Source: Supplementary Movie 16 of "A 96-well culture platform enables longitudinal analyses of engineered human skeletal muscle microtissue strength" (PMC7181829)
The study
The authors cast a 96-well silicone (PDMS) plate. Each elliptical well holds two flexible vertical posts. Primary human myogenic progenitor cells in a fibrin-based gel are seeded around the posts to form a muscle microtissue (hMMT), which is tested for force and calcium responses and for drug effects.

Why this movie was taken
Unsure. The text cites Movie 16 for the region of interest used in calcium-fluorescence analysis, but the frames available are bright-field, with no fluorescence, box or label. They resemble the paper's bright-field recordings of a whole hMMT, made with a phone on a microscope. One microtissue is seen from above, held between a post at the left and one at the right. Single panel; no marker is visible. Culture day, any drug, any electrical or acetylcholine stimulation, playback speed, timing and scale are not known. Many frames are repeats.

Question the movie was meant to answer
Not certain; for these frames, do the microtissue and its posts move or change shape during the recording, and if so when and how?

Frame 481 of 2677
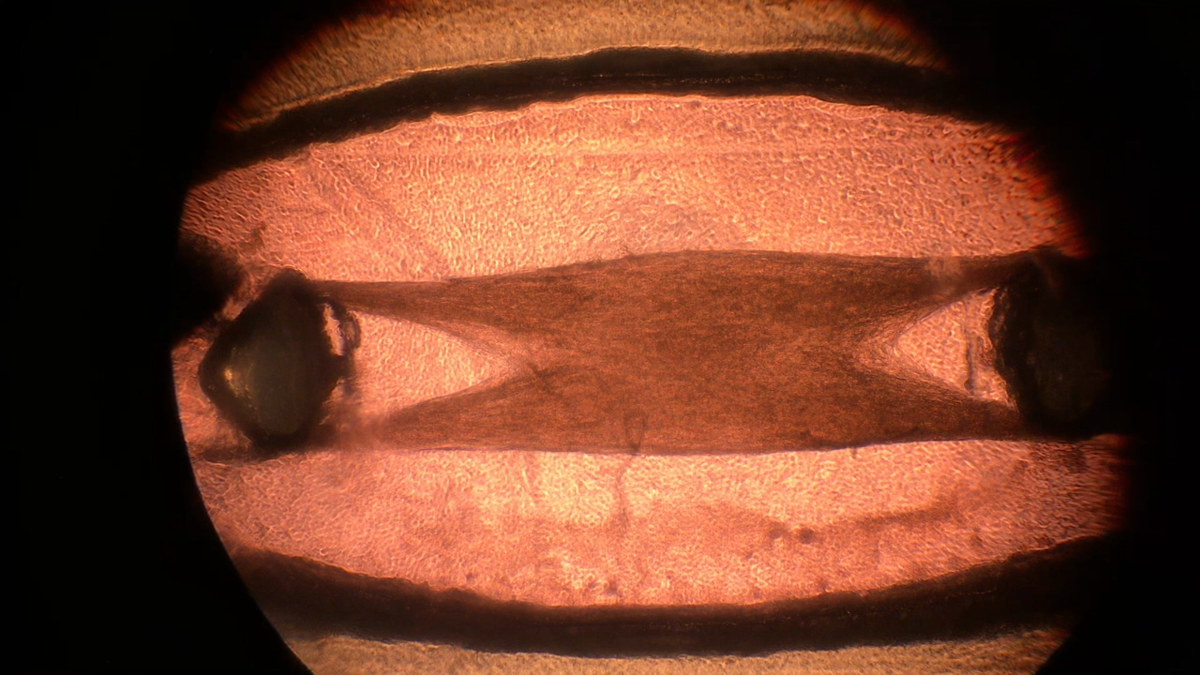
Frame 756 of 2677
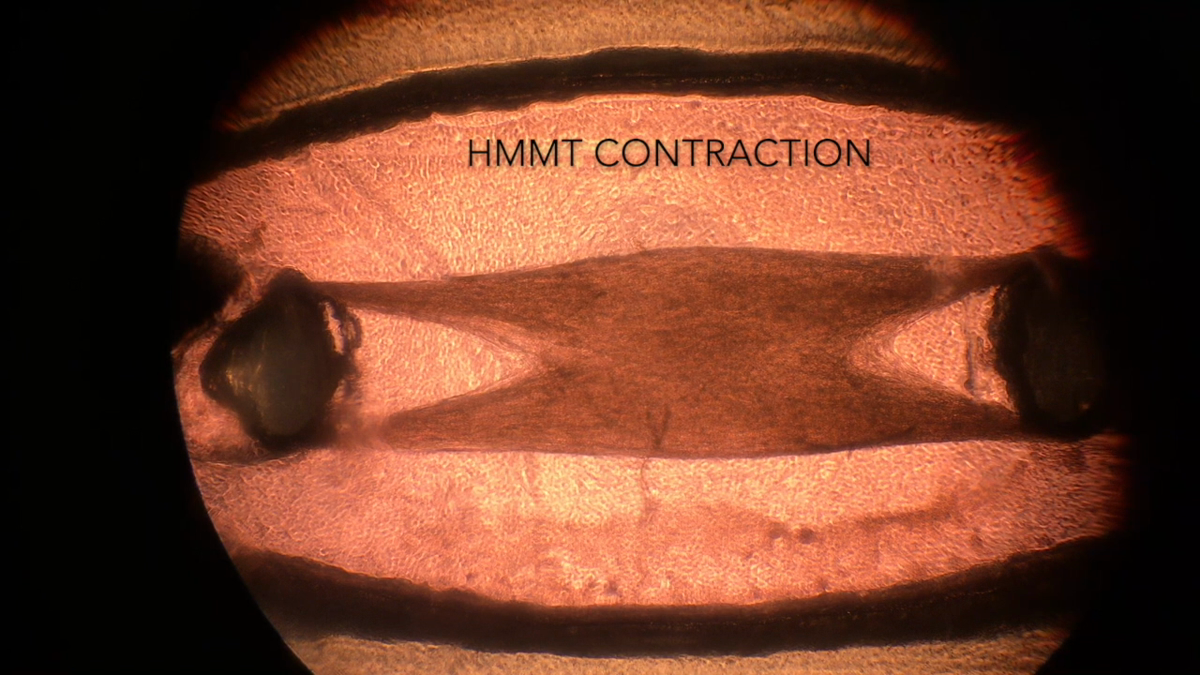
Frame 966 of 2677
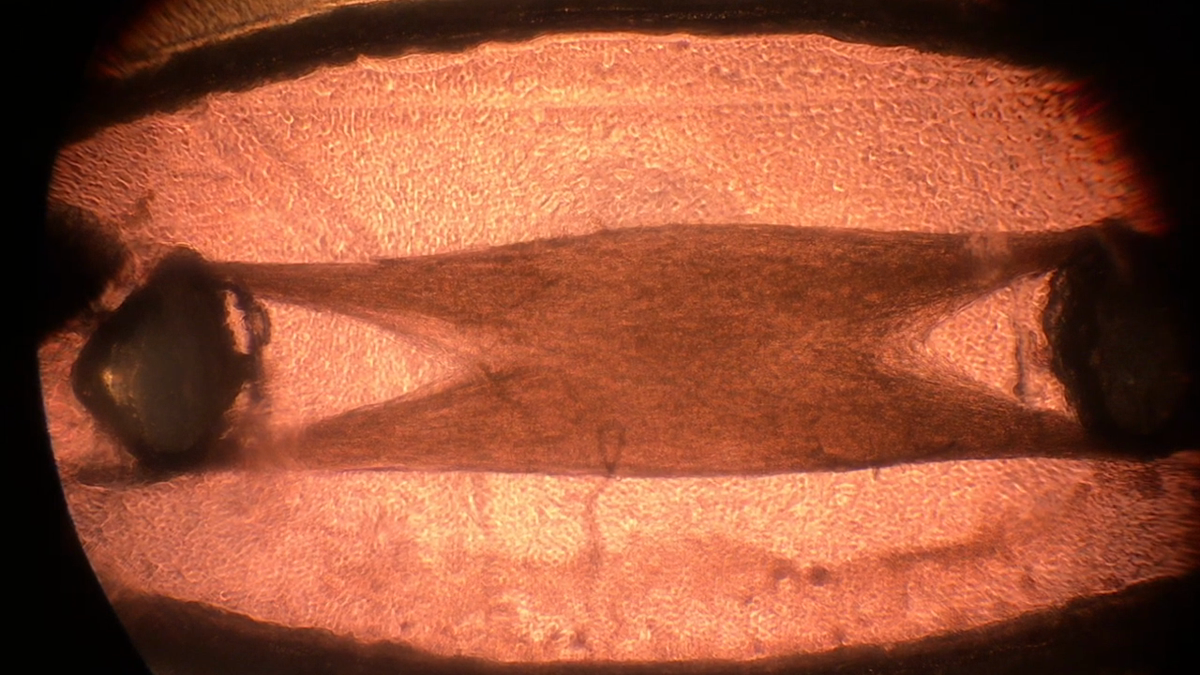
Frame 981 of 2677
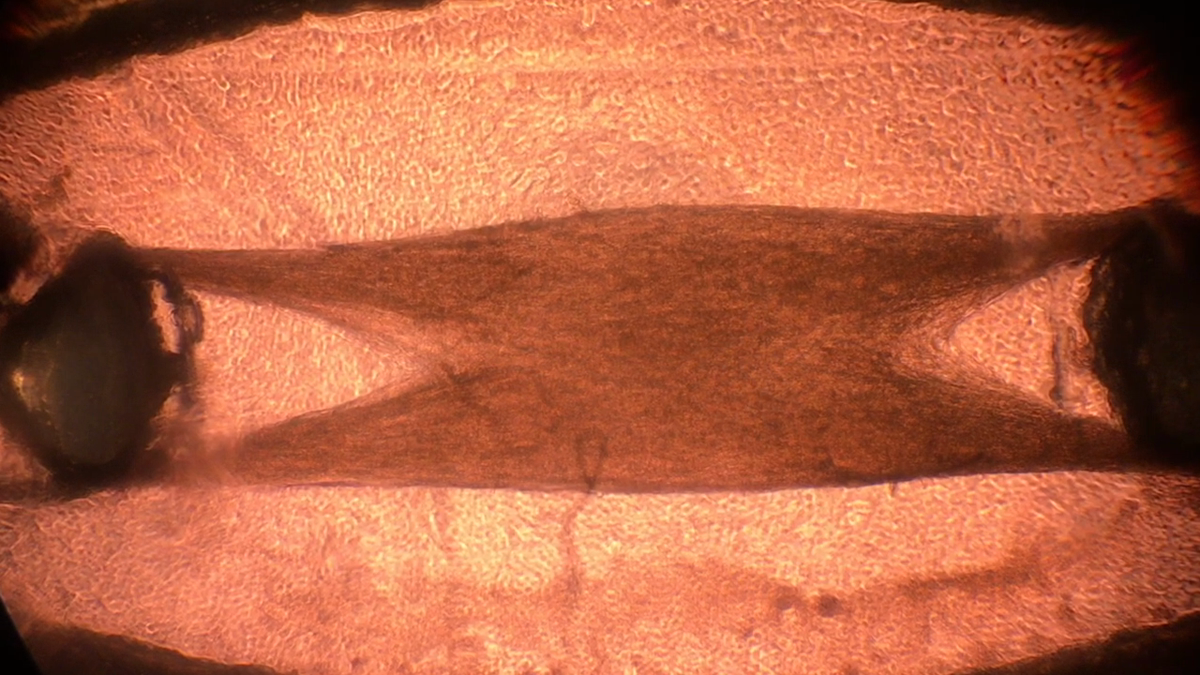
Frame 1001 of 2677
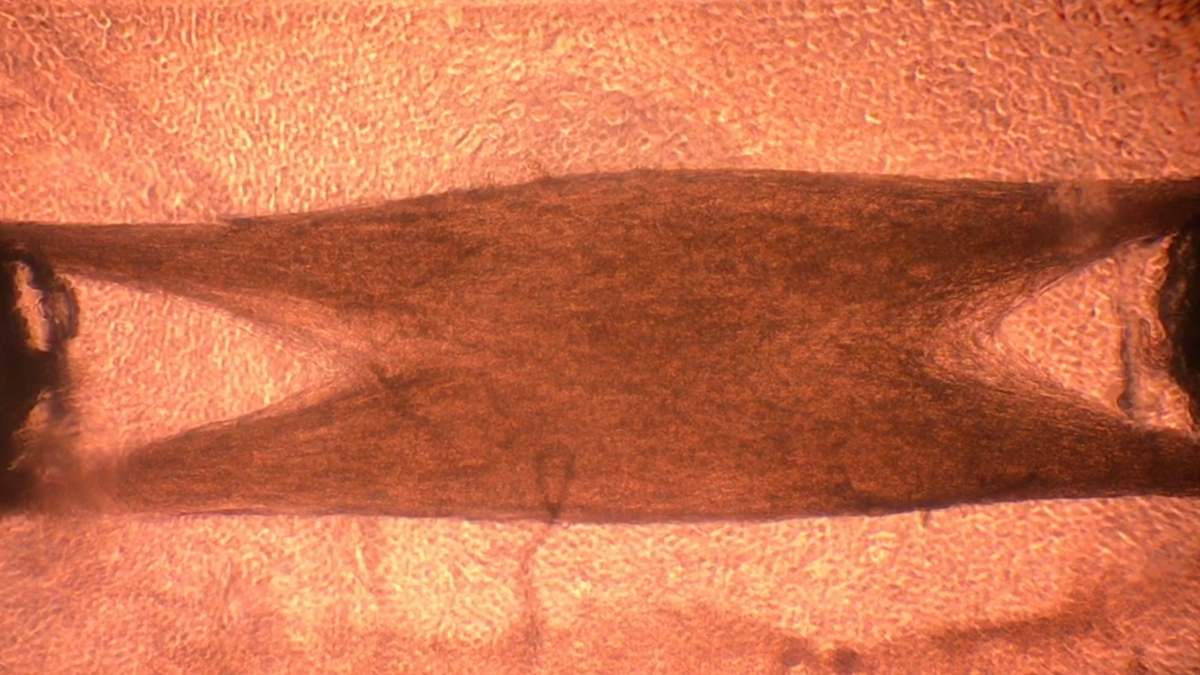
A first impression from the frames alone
The two ends strain in opposite directions: left arms stretch while right arms seem to shorten. In the first contraction the left arms move inward about 5.5% of the post spacing and their post about 3.5%, so the left arms lengthen. The right arms move about 1.3% and the right post about 2%, so the right arms should have shortened slightly. Both ends of a suspended tissue must carry nearly equal tension, so a difference in pull cannot easily explain opposite strains. The right arms probably contain working myotubes, while the left arms are weaker, less excitable or mostly matrix and are stretched in series by the core. Regional weakness of this kind would lower the whole-tissue force readout. The right post is dim, so its figure is the weakest link.

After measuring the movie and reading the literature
Left-end stretching depends on unknown post height
In a contracting lab-grown human muscle strip the left end moves further than the right, but six of seven trackable arm pieces shorten, and the one that seems to stretch lies beside a post where still and moving layers overlap, so opposite stretching of the two ends is not shown.

Two things could not be tested: the height at which this tissue sits on each post, and the upper right arm beside its post, which a still bright patch hides. Without them, the change in length of each whole arm is unknown. Everything below concerns one tissue, in tetanus at 20 Hz (legend).

The left end does move further. Against a still background (0.0 px), left arms move inward 24-35 px and right arms 10-16 px. But displacement is not strain. Of seven trackable arm regions, six have negative strain, five with an interval below zero; the core shortens 13-14%. Both core-side left regions shorten, by 7% and 9%, so the idea that the left arms are passive along their length is not supported.

One region of seven goes the other way. The upper left root shows +12% [+4,+21], reverses on relaxation, and rises by about 6% in the enlarged second contraction. It lies where apparent motion jumps from 1.6 to 27.6 px within 15 px, because a still blurred layer overlaps moving tissue. I think contamination is the likelier cause, but its interval excludes zero in both phases.

The post does not settle the matter. Some left-post edges barely move (0.5-3.6 px) while inner features move 13-24 px. I infer that the still outline is the base of a tall post carrying tissue 1.6-1.7 mm higher. Yet even the moving features, and the film around the post, mostly lag behind the left arms. The film matched the lower arm in one interval (6.5-11.5 versus 10 px) but fell short in the second contraction (4-9 versus 12-15 px) and in relaxation (8-12 versus 17-24 px). If those features lie at tissue height, the left roots stretch.

In Movie S3, one other tissue, fitted arm strain is negative in 8 of 8 arm-by-contraction values, 7 of 8 clear of zero, beside a core at -10.5%. A similar abrupt jump at its lower left root, and a right post face moving 29-39 px beside an arm moving 21-24 px, show how misleading near-post comparisons can be.

I put mixed post levels and contamination at about 60%, and real stretch limited to the left roots at about 25%. What I read of the paper contains no strain comparison; Figs 4-6 and several supplementary figures were not opened. The nearest paper I opened, PMC10965069, reports heterogeneous strain, central extension and unbalanced pillar forces in cardiac tissue. A side view of the posts during contraction would decide it.

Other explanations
1. Real stretch confined to the left roots near the post, chiefly the upper one (about 25%). For: 1 of 7 regions positive in both phases, about +6% in a second contraction, and post features and film that lag the arm. Against: still-layer contamination in exactly that strip; lower outer region -4.1% with an interval crossing zero.
2. Left arms weak or passive along their whole length, as first proposed (about 5%). Against: 2 of 2 core-side left regions shorten 7-9%. Excitability was not tested: no calcium movie of these arms.
3. Left end weaker but still shortening (about 10%). For: left -4 to -9%, right -7 to -17%. Against: lower-arm intervals overlap; one tissue.
4. Cause of the unequal end displacement (separate question): unequal post compliance, tissue height or occlusion; untested. The paper reports nearly equal mean L and R heights and small post variation, which does not favour it on average.
5. Camera drift: excluded for frames 501-925.

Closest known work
Nearest opened: PMC10965069 (MicroBundleCompute). Same: brightfield tracking of tissue between two pillars, heterogeneous strain, one example with extension (at the centre), unbalanced pillar forces, attachment suspected. Differs: cardiac tissue, not tetanus, extension not in one end's arms. Left as new: only the unproven possibility of stretch at one arm root in a human skeletal microtissue.
Not opened, search snippets only: PMC11304080 (pillar tracking), PMC9126583 (force-method review), PMC7351515 (model of lengthened regions in contracting muscle). Six searches; absence of a match is weak evidence.

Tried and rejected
Raw-intensity tracking at arm roots: contaminated by still layers. Lower-arm tip and patches at x below about 370: same. Film patches before about frame 541: low correlation (minimum 0.41-0.91), partly outside the lit field. Zoomed film patches are also possibly contaminated, but their lag behind the arm counts against me and is reported. Zoomed y=115 row (rises from 7 to 33 px) was judged contaminated by the tissue edge; if it is not, it too favours stretch. First zoom run failed for memory. S7 calcium shows the core only. S3 'L post edge' rests on 1-2 patches and was not used. My first draft gave the artefact about 80% and cited only film intervals that matched the arm; both were corrected.

